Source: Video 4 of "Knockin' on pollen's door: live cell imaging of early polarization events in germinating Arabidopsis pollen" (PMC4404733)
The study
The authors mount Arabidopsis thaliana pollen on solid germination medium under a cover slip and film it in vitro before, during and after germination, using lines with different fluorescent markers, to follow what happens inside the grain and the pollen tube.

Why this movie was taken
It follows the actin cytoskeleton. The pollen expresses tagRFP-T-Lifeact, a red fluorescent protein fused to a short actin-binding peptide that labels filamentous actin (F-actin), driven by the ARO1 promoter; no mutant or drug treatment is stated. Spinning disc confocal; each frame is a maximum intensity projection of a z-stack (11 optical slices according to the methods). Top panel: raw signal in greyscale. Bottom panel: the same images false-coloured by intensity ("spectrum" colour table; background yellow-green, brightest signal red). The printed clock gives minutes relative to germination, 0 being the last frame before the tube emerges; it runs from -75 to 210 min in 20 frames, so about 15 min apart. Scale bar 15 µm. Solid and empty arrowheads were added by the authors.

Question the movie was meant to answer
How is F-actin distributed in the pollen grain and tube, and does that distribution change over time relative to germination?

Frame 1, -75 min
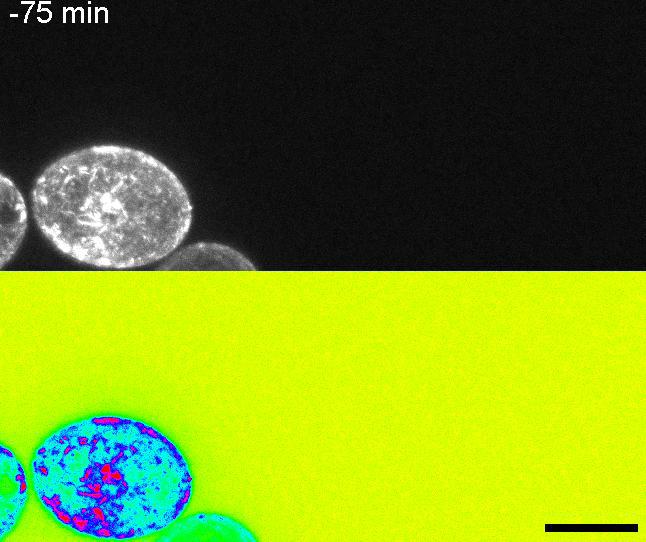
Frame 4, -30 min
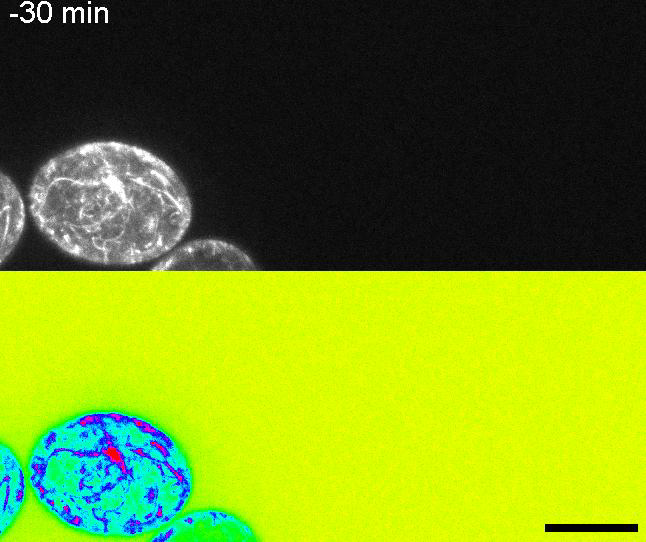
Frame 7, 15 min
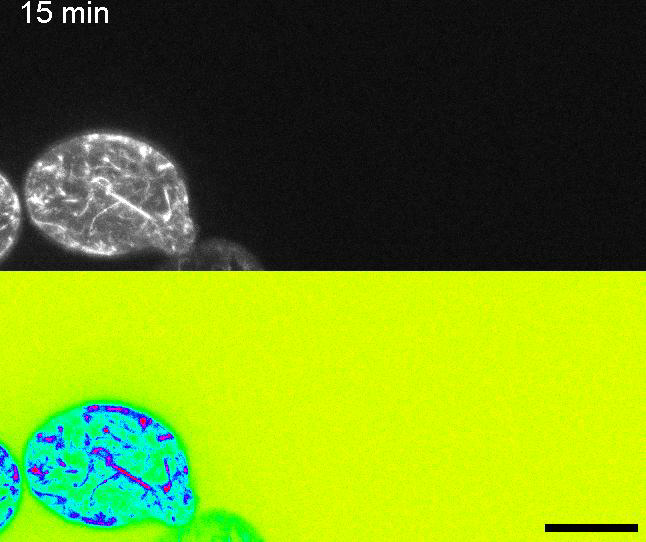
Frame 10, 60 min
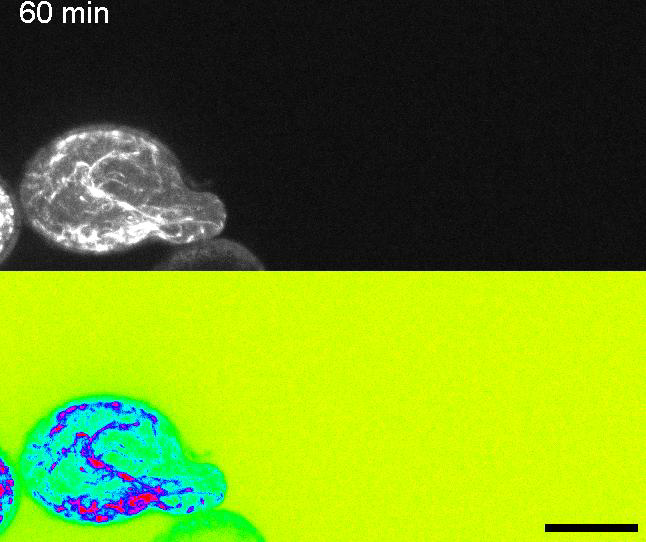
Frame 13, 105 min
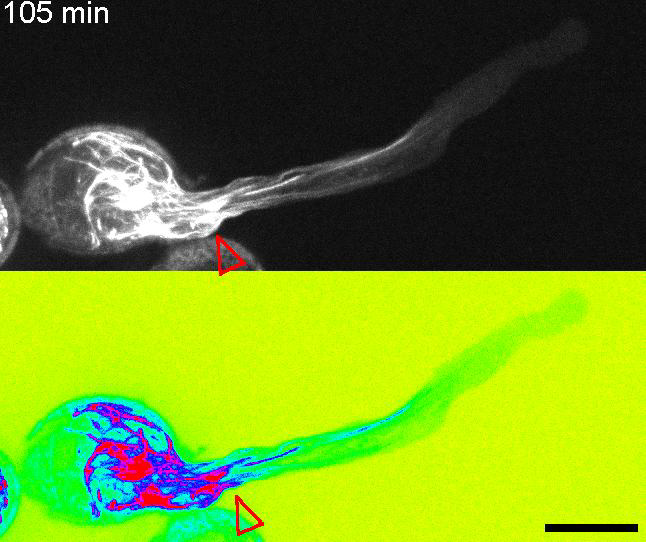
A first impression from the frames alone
Brief F-actin polarity away from the future exit in the last frame before emergence. Seen: at 0 min the cortex opposite the future exit is brightest and the exit side is the poorest part of the grain; the two sides are about equal at -15 and 15 min. The authors' arrowheads mark it. Established: other work reports actin gathering as a collar at the future site, so the opposite arrangement is unexpected. Inference: far-side actin could brace or push cytoplasm, or the exit cortex could be locally cleared (for example by severing) so that vesicles can dock. One time point only, and the adjacent grain dims at the same frame, so a tilt or focus change could contribute.

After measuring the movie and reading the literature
Pollen actin briefly shifts away from tube exit
In the last frame before the tube breaks out, the actin label in this one filmed pollen grain is about twice as strong on the side away from the exit, a pattern the authors already reported in 35 of 38 grains and explained as a possible brace.

Just before an Arabidopsis pollen tube breaks out, the grain must choose one patch of surface and push through it. The first reader saw that in the last frame before emergence the actin label is strongest on the side away from that patch. In this one grain the measurement confirms it. The far/exit ratio around the rim is 0.82-0.99 in the five earlier frames, 1.94 at 0 min and 1.00 at 15 min. With the axis left free, the dim side lies at 38° and the bulge later protrudes at about 20-40°. The size is uncertain: moving the outline by a few pixels and changing the sectors gives 1.11-3.24 for that frame, median 2.02, against medians of 0.77-1.15 for the others.

The gradient is not confined to the cortex, because the interior and the haze between filaments follow it. I first read it as mostly loss at the exit. That did not hold: relative to the grain mean, loss (-39%) and gain (+35%) are about equal, and clipping hides part of the gain. No volume marker exists, so filament loss and movement of cytoplasm or free probe cannot be separated.

Tilt was the main worry. The lower-right neighbour dims at the same step, which counts for it. But that neighbour stays dim for four more frames while the main grain evens out at once, and the dim side keeps its fine texture. Tilt may add to the effect.

The finding is in the source paper. The authors count it in 35 of 38 grains, show three more grains in Fig. 6C-E and draw it in Fig. 8A. One grain polarises twice along different axes, each time described as opposite the later exit, although the first instance looks weak by eye. Fig. 6C shows the state at two consecutive time points, so the one-frame duration here may reflect sampling. The authors also note the contrast with pear and Narcissus and possible marker differences, and suggest a mechanical counter-bearing.

Bracing and local clearing are both untested here: there is no force, drug, severing or second-probe evidence for this step. The vesicle peaks 3-20 min before emergence come from other grains. A review and a 2024 paper describe actin gathering at, or aligned toward, the exit, an unresolved conflict of timing, species or probe. The finding is real, published and repeated by its authors; only a per-frame number is added.

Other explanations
1. Tilt, focus or depth change, about 10% as main cause; may add to the size. For: the lower-right neighbour dims at the same step (86 -> 52) while the left one stays bright (142 -> 121), the direction a left-right tilt would give. Against: the lower-right neighbour stays dim (36-43) in frames 7-10 while the main grain evens out at once; texture is retained; two axes in one grain in Fig. 6E.
2. Movement of cytoplasm, organelles or free probe, about 35% as a substantial contributor (not exclusive). For: exit-side haze halves (100 -> 51). Against: bright far-rim patches. Cytosolic GFP in Fig. 2A begins at 0 min and shows no obvious void, but is not a matched control. Untested here.
3. Lifeact labelling bias, about 20%: authors note marker differences; other work describes actin directed to, or a collar at, the exit. Untested.
4. Bleaching, rescaling or annotation, under 2%: far side rises, recovery follows, colour mapping constant, arrowheads masked.

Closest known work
PMC4404733 (source, opened): same finding, same movie, same brace idea. Left as new: only a per-frame ratio and the haze measurement for one grain.
PMC7859277 (review, opened, passages): reports that actin filaments rotate along the grain edge and then gather as a collar at the future germination site, citing later work (Liu et al. 2018, not opened); opposite location.
PMC11712023 (opened, passages): F-actin aligned toward the future germination site as a common pattern, Arabidopsis included.
PMC12043234 (opened, passages): ROPGEF/ROP polarity at the germination site; no far-side actin in the passages returned.
PMC4883927 (actin rings in germinating pollen, linked from the source paper): not in the open collection, not read.

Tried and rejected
First segmentation merged with a neighbour; replaced. 'Mostly loss at the exit': withdrawn after normalising and counting clipped pixels. Brightness rescaling: rejected. Exit-side defocus: texture not reduced. Shared tilt as sole cause: time courses dissociate. Video3 and Video5 cannot test actin. Searches for a second report of far-side actin found only the source paper among the titles and openings returned.

